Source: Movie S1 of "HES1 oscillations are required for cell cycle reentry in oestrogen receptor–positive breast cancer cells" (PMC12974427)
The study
The authors use human MCF-7 breast cancer cells in 2D culture, a CDK4/6 inhibitor (palbociclib) that can be added and withdrawn, and long-term live confocal imaging of single cells to ask how levels of the transcription factor HES1 change over time and how this relates to the cell cycle.

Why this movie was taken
It is the vehicle control (DMSO, no palbociclib) for companion movies of drug-treated and drug-released cells. Cells were in DMSO for 5 days before imaging. Yellow is mVenus fused to the endogenous HES1 protein by CRISPR knock-in; it reports HES1 level and also serves as the nuclear marker. No other marker is shown. Single panel with an overlaid grid; scale bar 50 µm. The printed clock (h:min:s) runs from 0:00:00 to 49:29:55 over 199 frames, about 15 min apart; the caption says 48 h.

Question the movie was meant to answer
Under vehicle alone, what do the cells do over about two days, do they divide, and how does the HES1 reporter signal look in individual cells?

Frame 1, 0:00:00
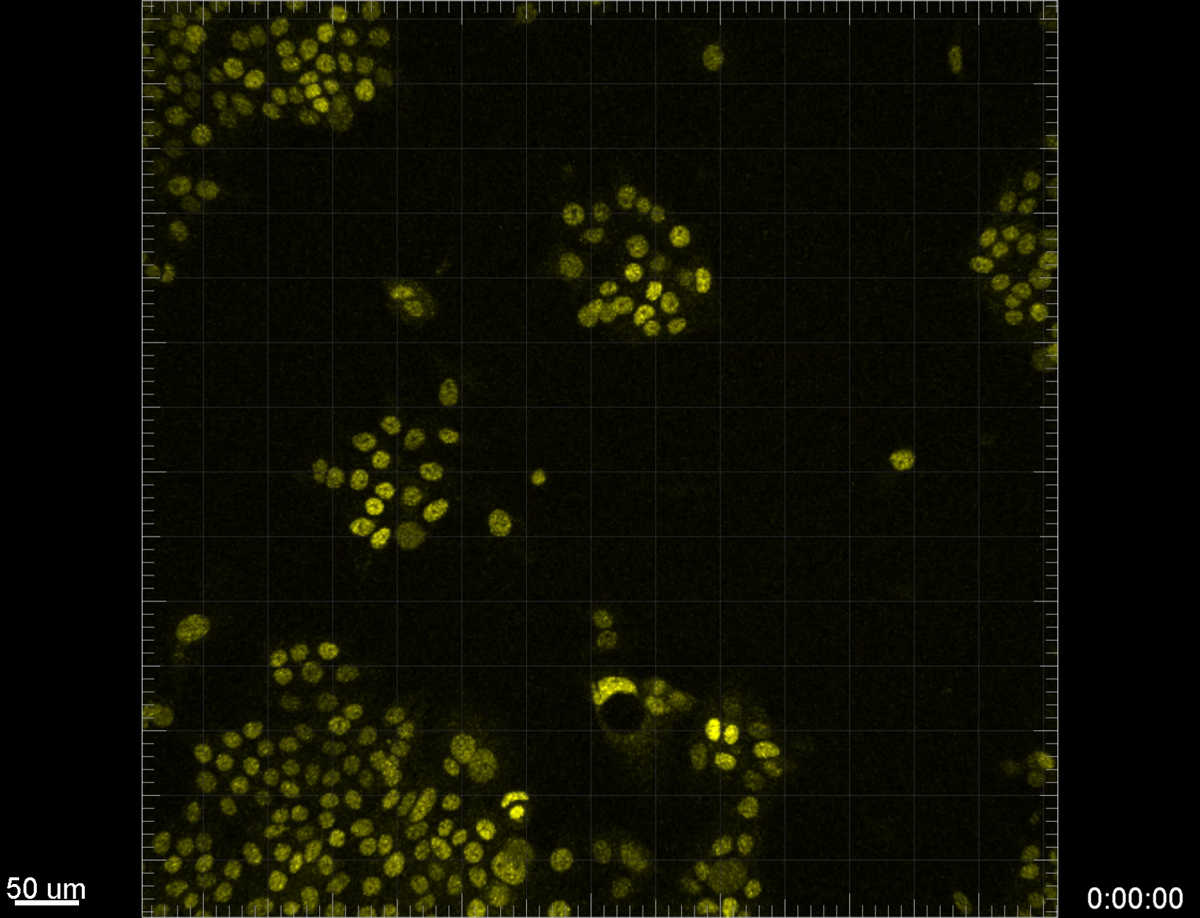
These MCF-7 cells are oestrogen receptor-positive luminal cancer cells that grow as cohesive epithelial islands. The mVenus knock-in tags their own HES1, a bHLH repressor and Notch target. In other systems, HES1 represses its own gene and its mRNA and protein turn over quickly, so its level can fluctuate or oscillate. HES1 also represses cell-cycle regulators, including p21 and p27 in some contexts. MCF-7 proliferation depends largely on oestrogen-driven cyclin D with CDK4/6, which inactivates RB and permits S-phase entry. Palbociclib blocks that step, but DMSO should leave it intact, so this movie probes baseline division and HES1 behaviour.

After five days in vehicle, the cells form crowded islands with a few solitary cells between them, consistent with earlier clonal growth. HES1 is mainly nuclear, with darker patches that are probably nucleoli. Its level differs between immediate neighbours, which could reflect unsynchronised HES1 or cell-cycle states, though focal height also affects brightness. A few nuclei are much larger and often dimmer, possibly polyploid with diluted HES1. One bright nucleus is bent around a large signal-free cavity, probably a vacuole, and another curves over a compact nucleus, possibly a cell-in-cell structure. No division can be confirmed from this single frame.

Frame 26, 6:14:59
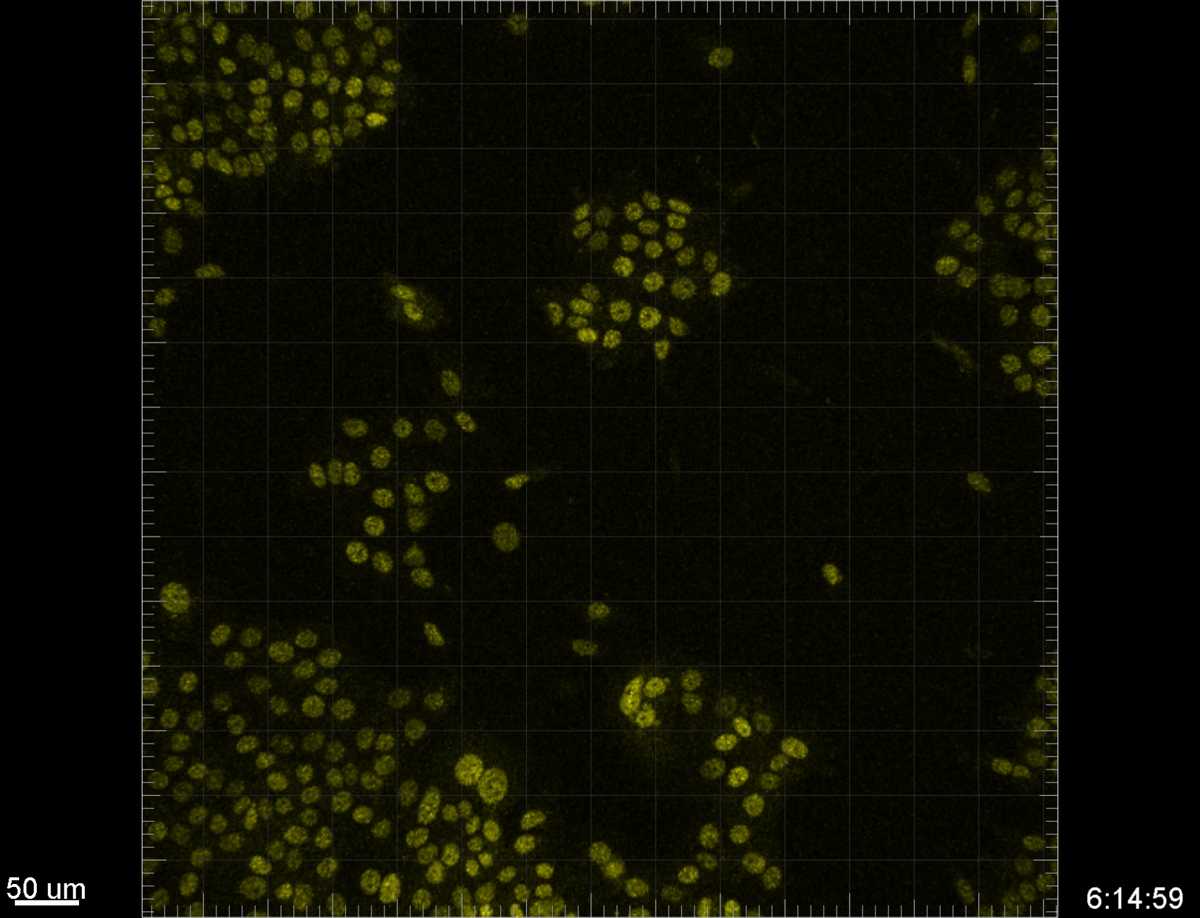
Under vehicle, the cells are cycling, and each division redistributes HES1. The large, smooth, dim body in the small island above the largest one was a rounded mitotic cell: it stretches by 0:45 and two small nuclei replace it by about 1:15. A second division runs beside it near the end. An isolated cell shows the sequence best. Its bright nucleus gives way at 0:30 to a broad haze, the haze rounds up by 1:00 and splits at about 2:30, and the daughters then migrate more than 100 µm apart. Over the first hour the cell's total signal changes little while the mean drops by up to half, so HES1 has spread through the cell at envelope breakdown and need not have been degraded. My earlier suggestion of polyploidy was therefore wrong for that island cell, although two giant neighbours in the largest island persist undivided and may be polyploid.

The vacuole-like cavity swells until about 2:30, stretching the HES1-bright nucleus thin. By 3 h it has vanished and the nucleus has recoiled into a lobed mass, probably after the vacuole emptied or ruptured. The dimming across the field, about a fifth, could be bleaching or focus drift, so it is not evidence of a shared HES1 decline.

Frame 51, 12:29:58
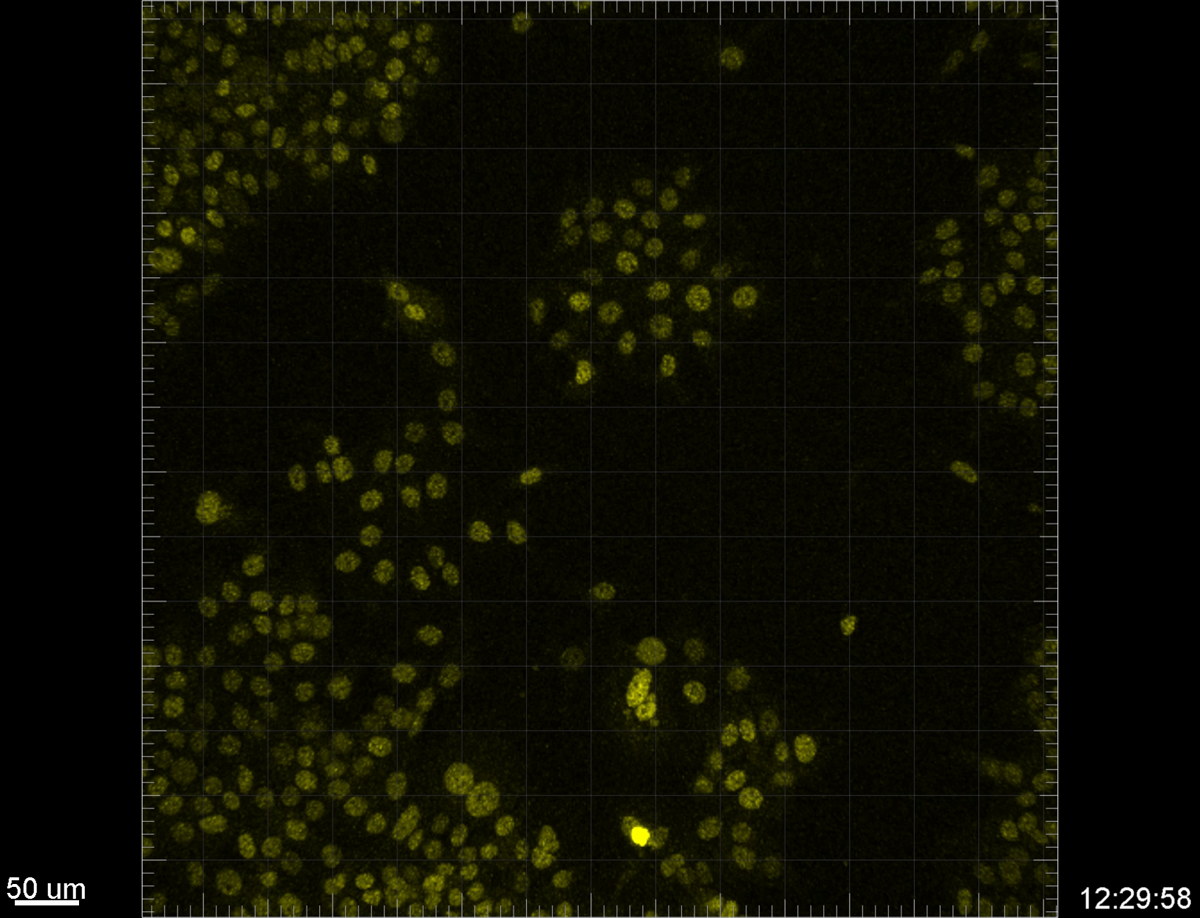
The vehicle-treated cells go on proliferating. The solitary cell beside that same small island, a smooth, dim ball at 6:15, was a rounded mitotic cell: it pinches in two at 6:30, and two small, faint nuclei are distinct by 7:15. These are clearly brighter an hour later, probably as re-forming nuclei re-import and concentrate HES1, possibly with new synthesis. Unlike the earlier pair, these daughters stay within about 30 µm. Beside the lobed nucleus left by the vacuole, a bright nucleus loses its outline at 11:45 and is a smooth, dim ball by 12:15, so that cell is now in mitosis. The large islands spread outward, through growth, migration or both.

Size alone does not predict division: the paired giant nuclei remain intact and side by side, perhaps in one binucleate cell, and another large-nucleated cell migrates roughly 80 µm undivided. The lobed nucleus gains small satellite bodies, suggesting micronuclei or fragmentation.

A compact, saturated body forms by 7:00 where a nucleus lay, then persists and drifts. A dying, condensed or autofluorescent cell seems likelier than a HES1 surge, though debris is possible. Elsewhere, one isolated nucleus fades more than its neighbour, through HES1 loss, dilution or focus.

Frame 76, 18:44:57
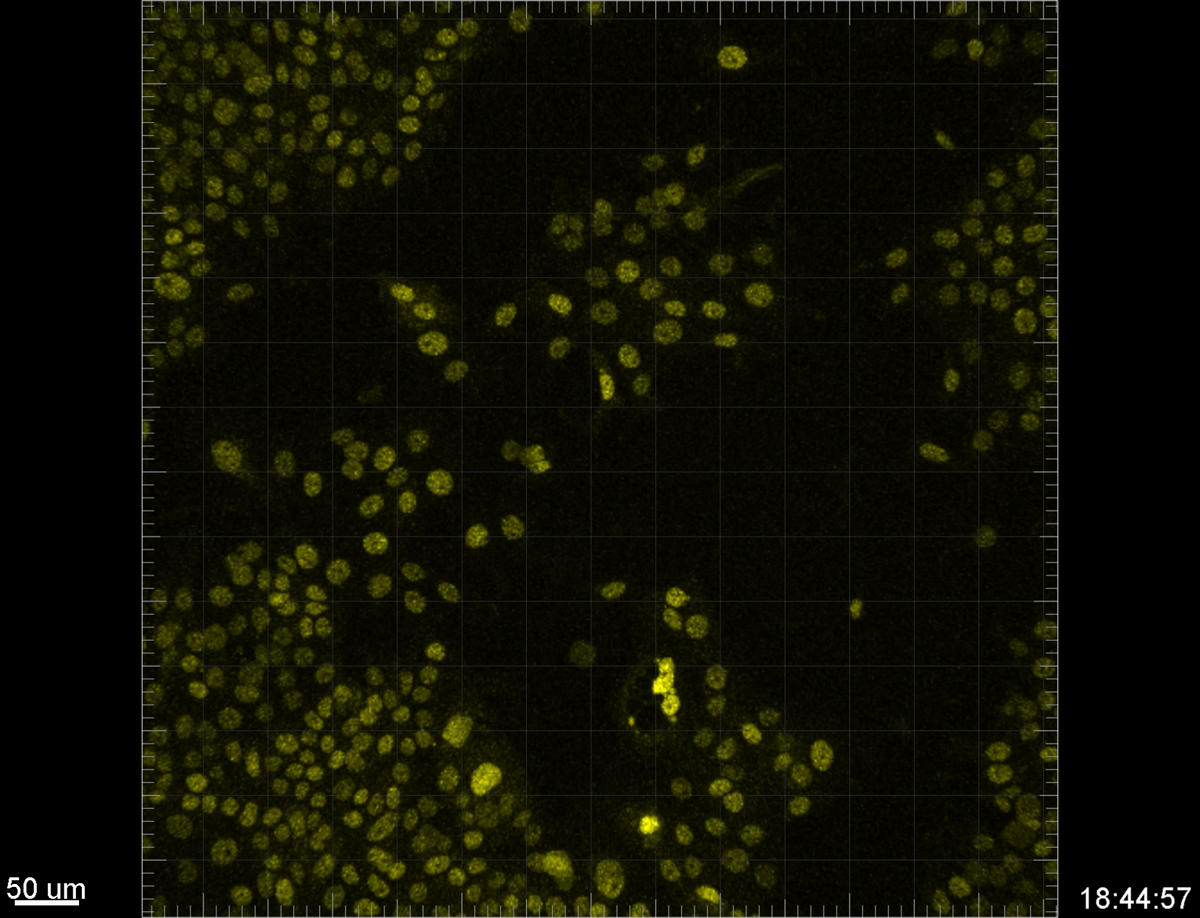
The vehicle-treated cells keep dividing, now including the paired giants. Both giant nuclei lose their outlines together between 12:45 and 13:00 and HES1 floods one broad area, as expected if a binucleate cell's shared cytoplasm drives both into mitosis. The whole cell then rounds into a single mass by 14:15 and becomes lobed at 14:45. Large, irregular nuclei re-form from about 15:30; four now lie along that island edge, suggesting an abnormal, possibly multipolar division, though their lineage is uncertain. HES1 returns unequally, one large nucleus ending about half again as bright as the next, through re-import, unequal inheritance or new synthesis.

Two ordinary divisions are somewhat quicker. The rounded cell beside the lobed nucleus becomes two by 13:30. A lone cell between islands has a sharp nucleus at 12:45, is a smooth, dim ball at 13:00 and splits at 13:45, its daughters staying close. The largest island is also visibly more crowded.

The lobed nucleus condenses and brightens beside a newly rimmed dark cavity, probably a refilled vacuole; its brightness may partly reflect compaction. An elongated, faint structure beside the central island may be a stretched cell with cytoplasmic HES1 or autofluorescence.

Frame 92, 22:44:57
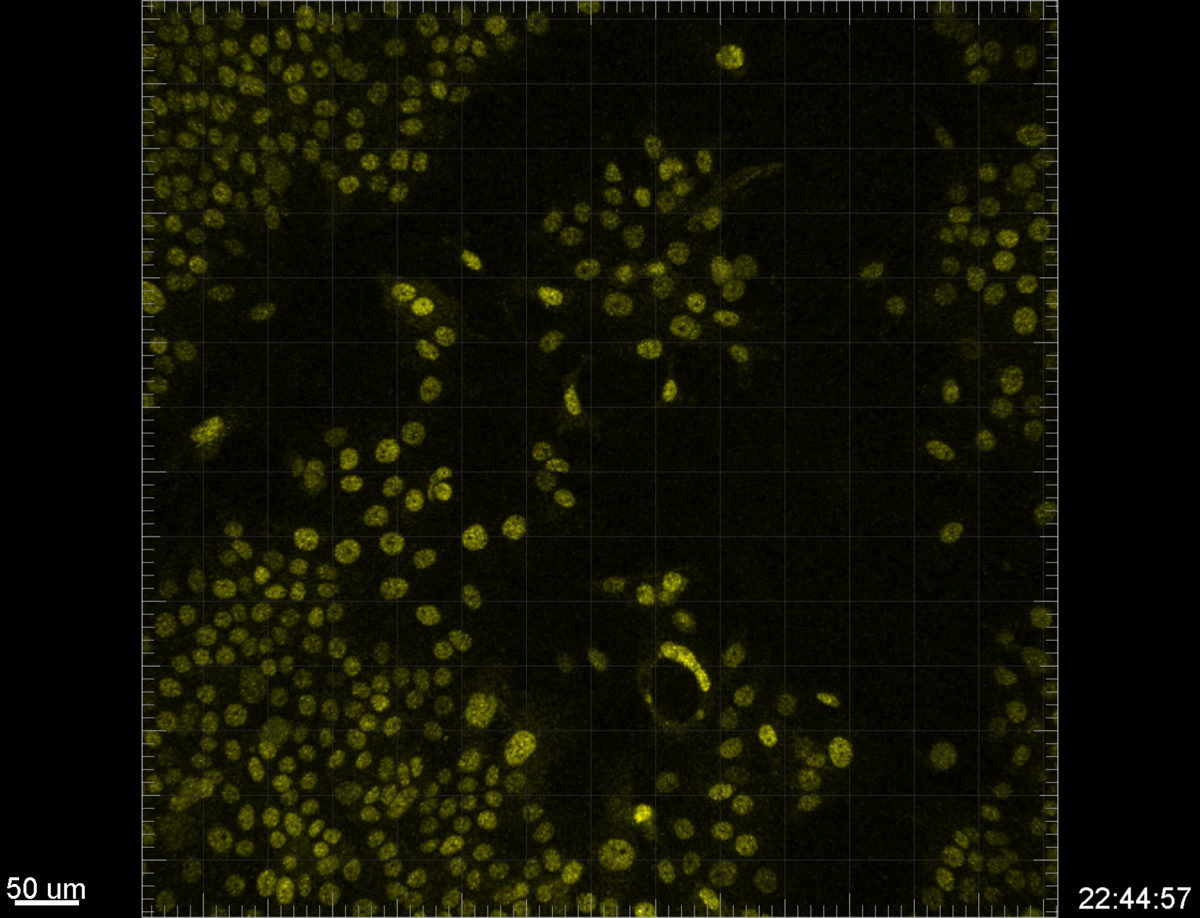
Under vehicle, the cells keep passing through mitosis roughly midway through the recording, as expected if CDK4/6 is active. Above the largest island, one nucleus has lost its outline by 19:30, the cell rounds up, and two small nuclei stand in its place by 21:00. They stay nested, a dimmer crescent bent around a compact, brighter nucleus, which could be partial engulfment of one daughter by the other; MCF-7 cells can internalise mitotic neighbours (PMC5505699). The solitary dim cell left of the vacuolated one becomes two faint nuclei by about 20:00, and only one daughter is clearly brighter by 22:45. That difference could reflect unequal HES1 recovery or focal height. A third cell, in the short chain left of the central island, becomes a smooth, dim ball by 21:00 and splits at 21:45.

The vacuolated cell's cavity refills gradually to about 50 µm and draws its lobed, HES1-bright nucleus into a thin crescent, while satellite bodies sit on the rim. This repeats the first stretching and supports renewed vacuole swelling; nothing suggests this nucleus is dividing.

Two of the large, re-formed nuclei stay intact and move outward with the island edge. A lone elongated cell migrates about 70 µm toward the vacuolated cell's island.

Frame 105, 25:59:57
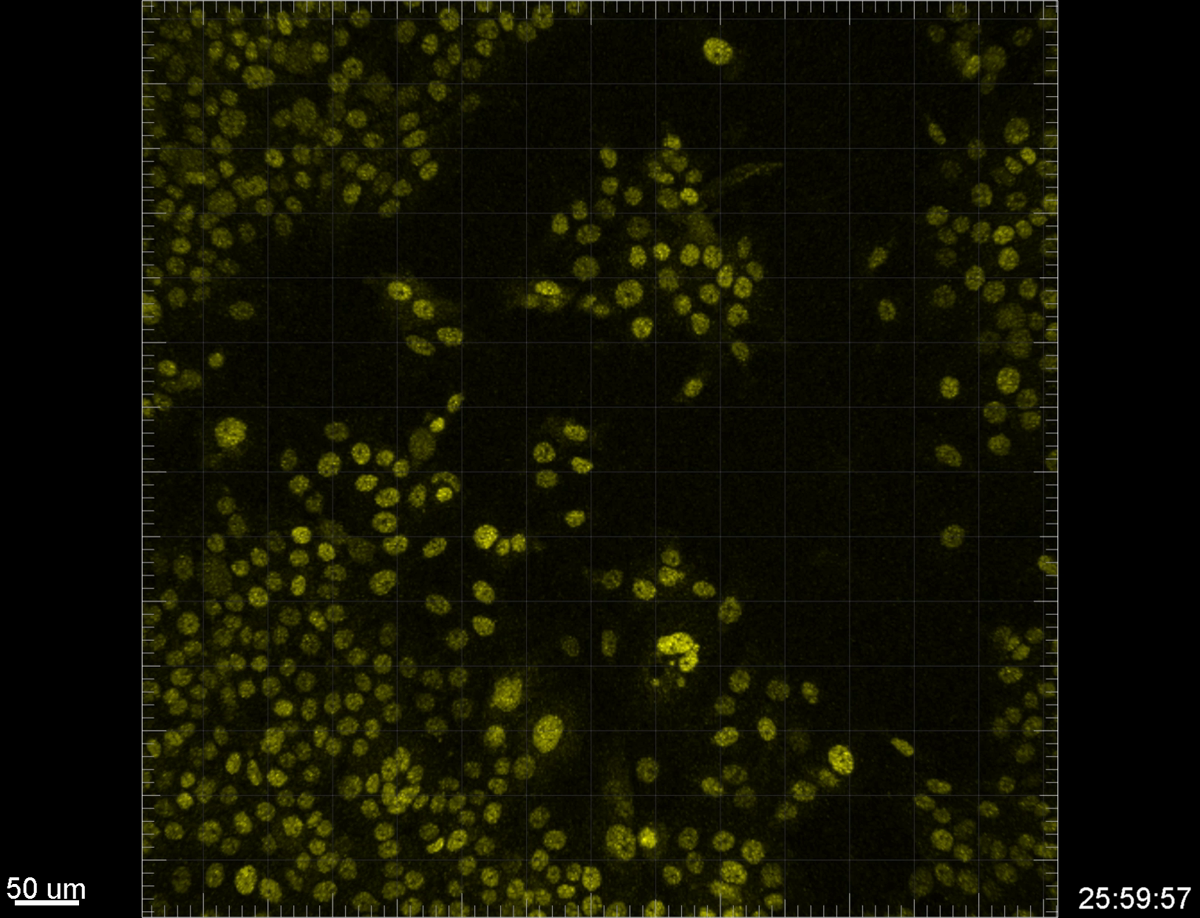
The vehicle-treated cells keep dividing and scattering. In the pair between the lower-left island and the vacuolated cell, one nucleus is sharp at 24:00, its cell is a smooth, dim ball by 24:15, the ball stretches from 25:00, and two small nuclei replace it by 25:30. Its HES1-bright neighbour stays intact, so proximity does not synchronise them. Above, another rounded cell becomes two by 25:30; a cell beside it loses its nuclear outline around 25:15 and is now a dim ball, so it is already in mitosis. A large, dim solitary cell near the lower right-hand island, rounded at 22:45, elongates by 23:15 and gives two smaller nuclei by about 24:15, which then separate, one elongating as it migrates.

The vacuole collapses again, between 22:45 and 23:15. The HES1-bright crescent shortens and thickens within that half hour, then folds into a lobed mass by 24:30, with satellite bodies drawn close. This second fill-and-collapse cycle favours vacuole discharge, and the compact nucleus's higher brightness probably reflects recoil at least as much as new HES1. The giant re-formed nuclei remain intact, still advancing with the island edge.

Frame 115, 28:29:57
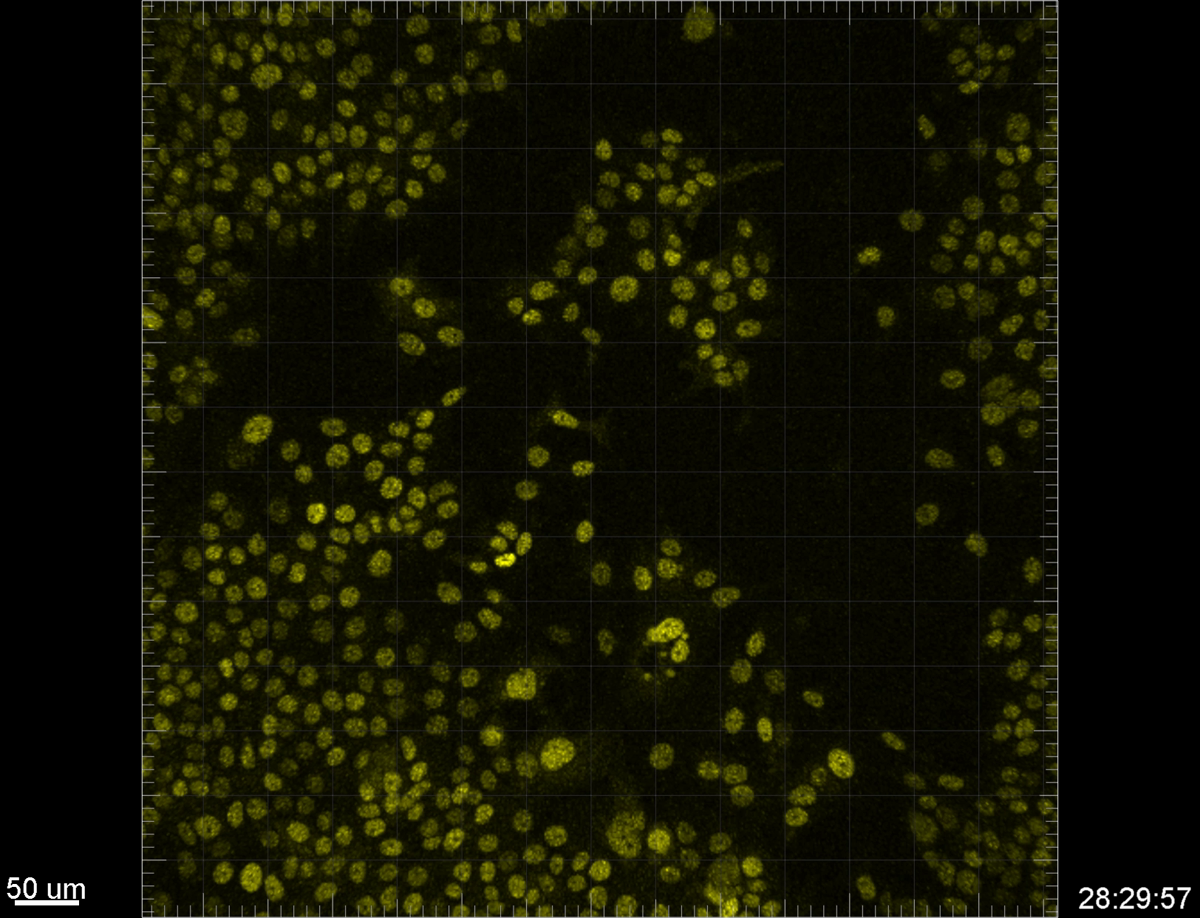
The vehicle-treated cells keep dividing, and the pair beside the lower-left island now completes its second mitosis. The HES1-bright nucleus that stayed intact while its neighbour divided is still sharp at 26:30, its cell is a smooth, dim ball by 26:45, and smaller nuclei replace it by about 28:00. So high HES1 did not prevent this cell from entering mitosis, and the sudden drop fits envelope breakdown better than gradual protein loss. One of its neighbour's new daughters is about 1.6 to 1.8 times as bright as its sister between 27:30 and 28:30, which could mean unequal HES1 accumulation, nuclear compaction or a changed focal height.

The rounded cell at the lower-left island's tip is replaced by smaller nuclei by 26:30. Just below it, two neighbouring cells become dim balls by 27:15 and a cluster of small nuclei replaces both by 28:30; a single cell below them splits by 27:45. The bright solitary nucleus at the top gives way to a broad haze at 28:15 and the cell rounds up at the edge of the field, entering mitosis.

The vacuolated cell's nucleus stays lobed without obvious restretching, and the giant nuclei remain undivided.

